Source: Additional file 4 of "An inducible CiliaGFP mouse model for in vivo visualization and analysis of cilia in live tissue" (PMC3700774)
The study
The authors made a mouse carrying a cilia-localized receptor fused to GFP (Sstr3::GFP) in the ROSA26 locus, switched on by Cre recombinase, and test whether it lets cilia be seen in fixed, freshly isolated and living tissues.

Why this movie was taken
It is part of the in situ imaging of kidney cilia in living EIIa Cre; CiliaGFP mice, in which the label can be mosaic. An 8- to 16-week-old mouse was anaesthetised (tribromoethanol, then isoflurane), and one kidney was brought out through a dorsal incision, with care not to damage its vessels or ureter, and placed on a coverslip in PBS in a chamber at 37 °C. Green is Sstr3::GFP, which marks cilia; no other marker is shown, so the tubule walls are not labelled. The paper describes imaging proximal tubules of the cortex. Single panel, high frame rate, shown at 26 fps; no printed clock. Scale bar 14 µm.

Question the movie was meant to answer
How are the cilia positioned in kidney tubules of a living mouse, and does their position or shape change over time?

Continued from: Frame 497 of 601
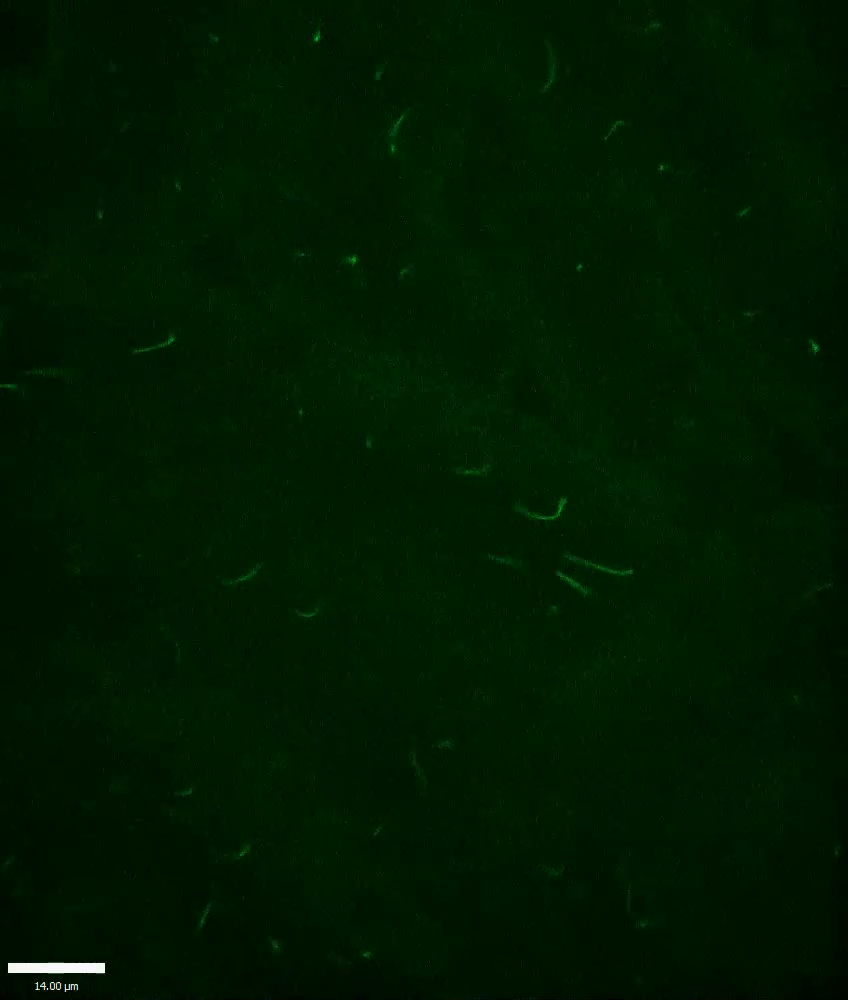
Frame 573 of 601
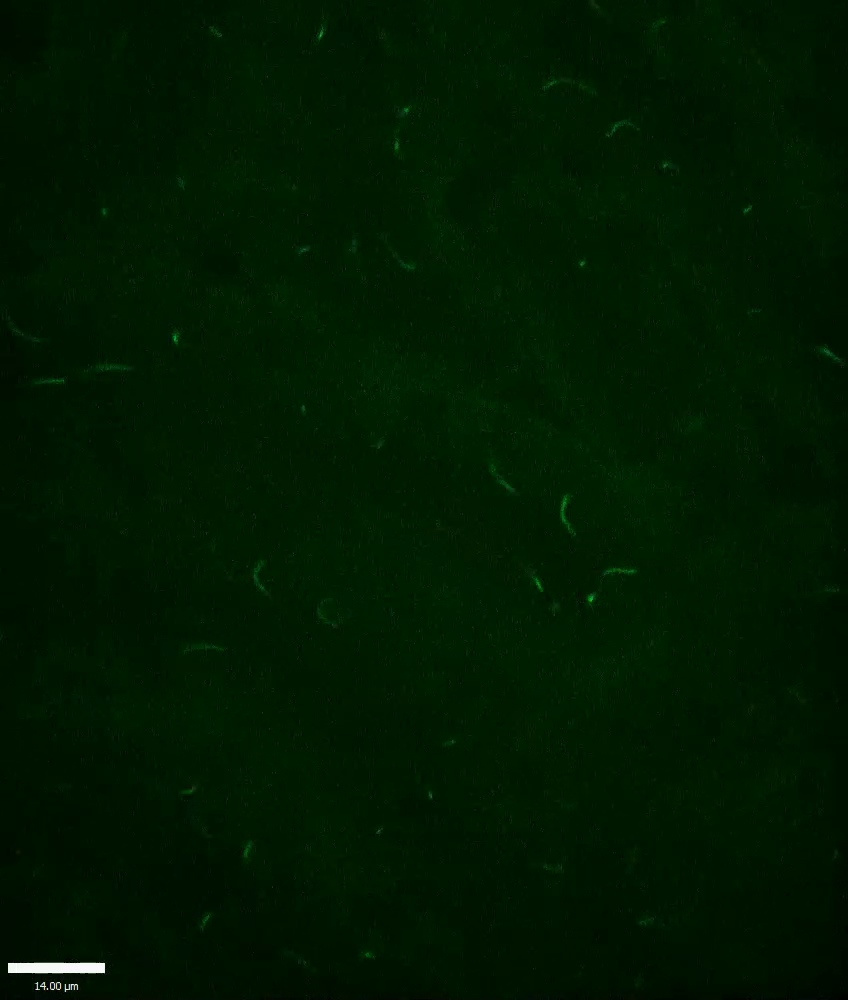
Lumen fluid probably continues its regular to-and-fro motion, again through nearly twenty cycles in about three seconds of playback. The central pair first alternate between J shapes and the opposite bow. They then spend a stretch of views in steep, partly bent shapes, as expected when frames fall near mid-stroke, before the alternation becomes clear again and they end bowed. The distal parts curve clearly past upright, which recoil alone would not readily produce, so backflow is again favoured.

By the end, in the bowed phase, the far pair lie on their J-opposite side, the L-shaped cilium is a dot, and below the centre the 10 µm shaft projects only about 5 µm. A C-shaped neighbour curls almost into a half-circle, while two other cilia open to about 6 µm, as expected if one driver flattens some and raises others.

In the intermediate views one of the pair blurs into a fan. That fits an average over fast swinging rather than rest. Point-like cilia shift by less than 1 µm, and bases stay anchored.

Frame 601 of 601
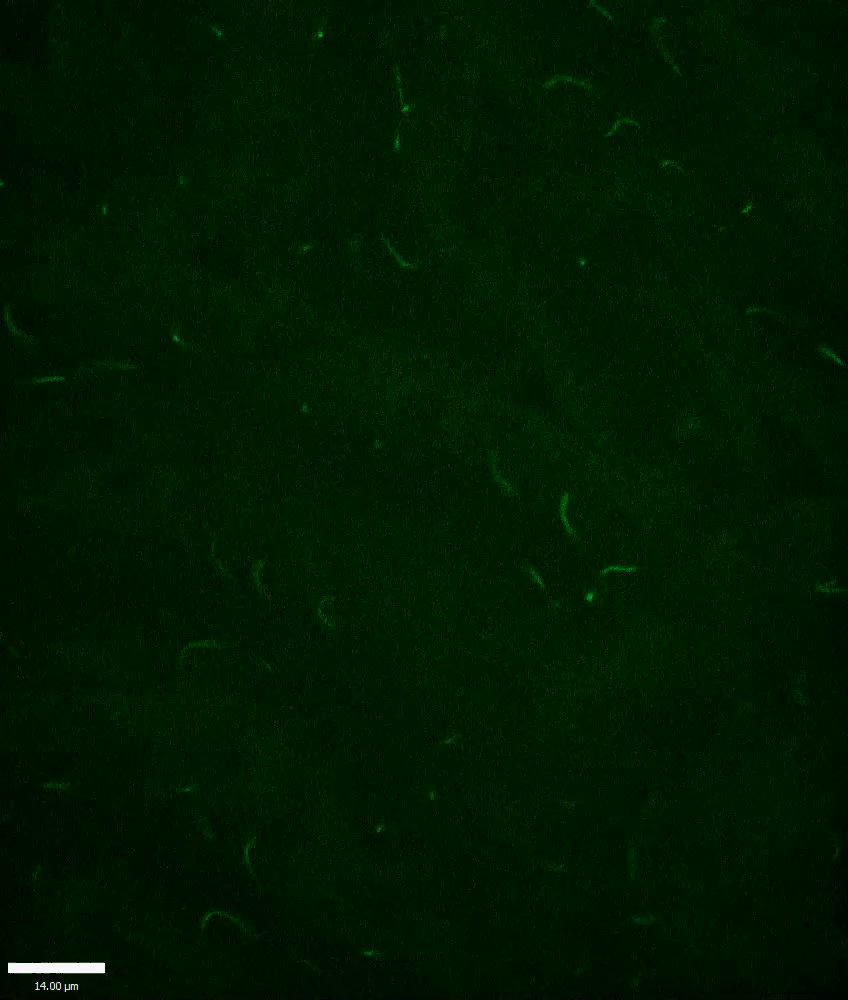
Lumen fluid probably keeps reversing to the end, with seven pushes toward the J side in this last second of playback. The central pair fold into J shapes and bow back each time, finishing bowed. The far pair reverse and return with them, while below the centre the dot opens into a shaft in every J phase and then closes again.

The bowed phase does not load every cell equally. By the end, a 3 µm dash has become a hook of about 8 µm and a neighbour has doubled to about 6 µm, while the central pair barely differ. Local drag or a slight focal change could explain this.

Point-like cilia end within about 0.3 µm of where they began this interval. Across the movie, positions at the base persist while shape changes reversibly at a steady six or so cycles per second of playback, which answers the question: these cilia are anchored but mechanically compliant. Rhythmically reversing fluid is the likeliest cause and the pulse its likeliest driver, but the movie shows neither the flow, a heart trace, nor any signalling response.

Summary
Tubule cells each anchor a primary cilium by a basal body, leaving a flexible shaft in lumen fluid. Sstr3::GFP shows these shafts swinging about persistent base positions in one steady rhythm through all 23 s of playback: about 6.4 cycles per second (26 fps), near four frames per cycle. In each cycle the central pair fold into J shapes (for example at 7.0 and 12.0 s), rise, bow to the opposite side (10.4 and 23.1 s) and return, while cilia across the field swing with them. Stretches in which shafts look steep or nearly upright (near 4, 8, 12–13, 17 and 21 s) recur every 4 s or so. They are probably mid-stroke views caught when frames fall between the extremes, so they do not show the drive slackening. Point-like cilia move only about 0.5 µm in each cycle and drift by about 1 µm, so tissue displacement cannot produce these swings. Passive bending by rhythmically reversing fluid fits best, because curvature past upright exceeds simple recoil. Neither fluid nor driver was seen.

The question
The movie answers much of it. Cilia are anchored but change orientation and shape continually: frames 183 and 313 repeat one posture, frames 271 and 601 nearly repeat the other, frames 179–183 catch rapid switching, and frames 323–333 show shafts mid-swing. Bases keep their relative places throughout. Many cilia align broadly when deflected (frame 313), while others, probably in differently oriented tubules, swing along other directions. Faint background outlines several tubules, with the central and far pairs apparently along one of them, but apical surfaces, tubule type and net flow direction cannot be read without other labels. Projected lengths (dots to about 10 µm) reflect tilt and focus as well as true length. Real rates depend on playback being real time.

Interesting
1. *Stiffer base.* In J-shaped cilia, the first 2–4 µm turns far less than the distal part. Basal anchorage, a stiffer proximal axoneme, or shelter within a brush border could explain this. I am fairly sure of the pattern, unsure of the cause. Test: label brush border and basal bodies, image in 3D, and fit bending models.

2. *A heart-like rhythm.* Distant cilia share one rate, and the tissue moves in step. In real time 6.4 per second is about 380 per minute, within the anaesthetised mouse heart range (about 300–570; PMC10290602), and probably too fast for breathing. The turn into the J also looks quicker than the return, as a pulse might produce. In the study's companion movie of an animal's death (Additional file 5), fast swinging of the cilia stops, and a commentary on the study describes pulsatile, coordinated motion at reduced heart rate (PMC3700750). I am sure of the synchrony and fairly confident of the pulse. Test: timestamped imaging with ECG and respiration traces, plus a filtered fluorescent tracer.

3. *Small offsets between cells.* Each cilium revisits its own shapes, but some, including the distant arched one, turn up to about a tenth of a cycle ahead of the central pair. Pulse arrival, tubule compliance or cilium stiffness could set this. Confidence is moderate, since few frames sample each cycle. Test: faster volumetric tracking with labelled walls and a calcium reporter, which would also show whether bending has any signalling effect.

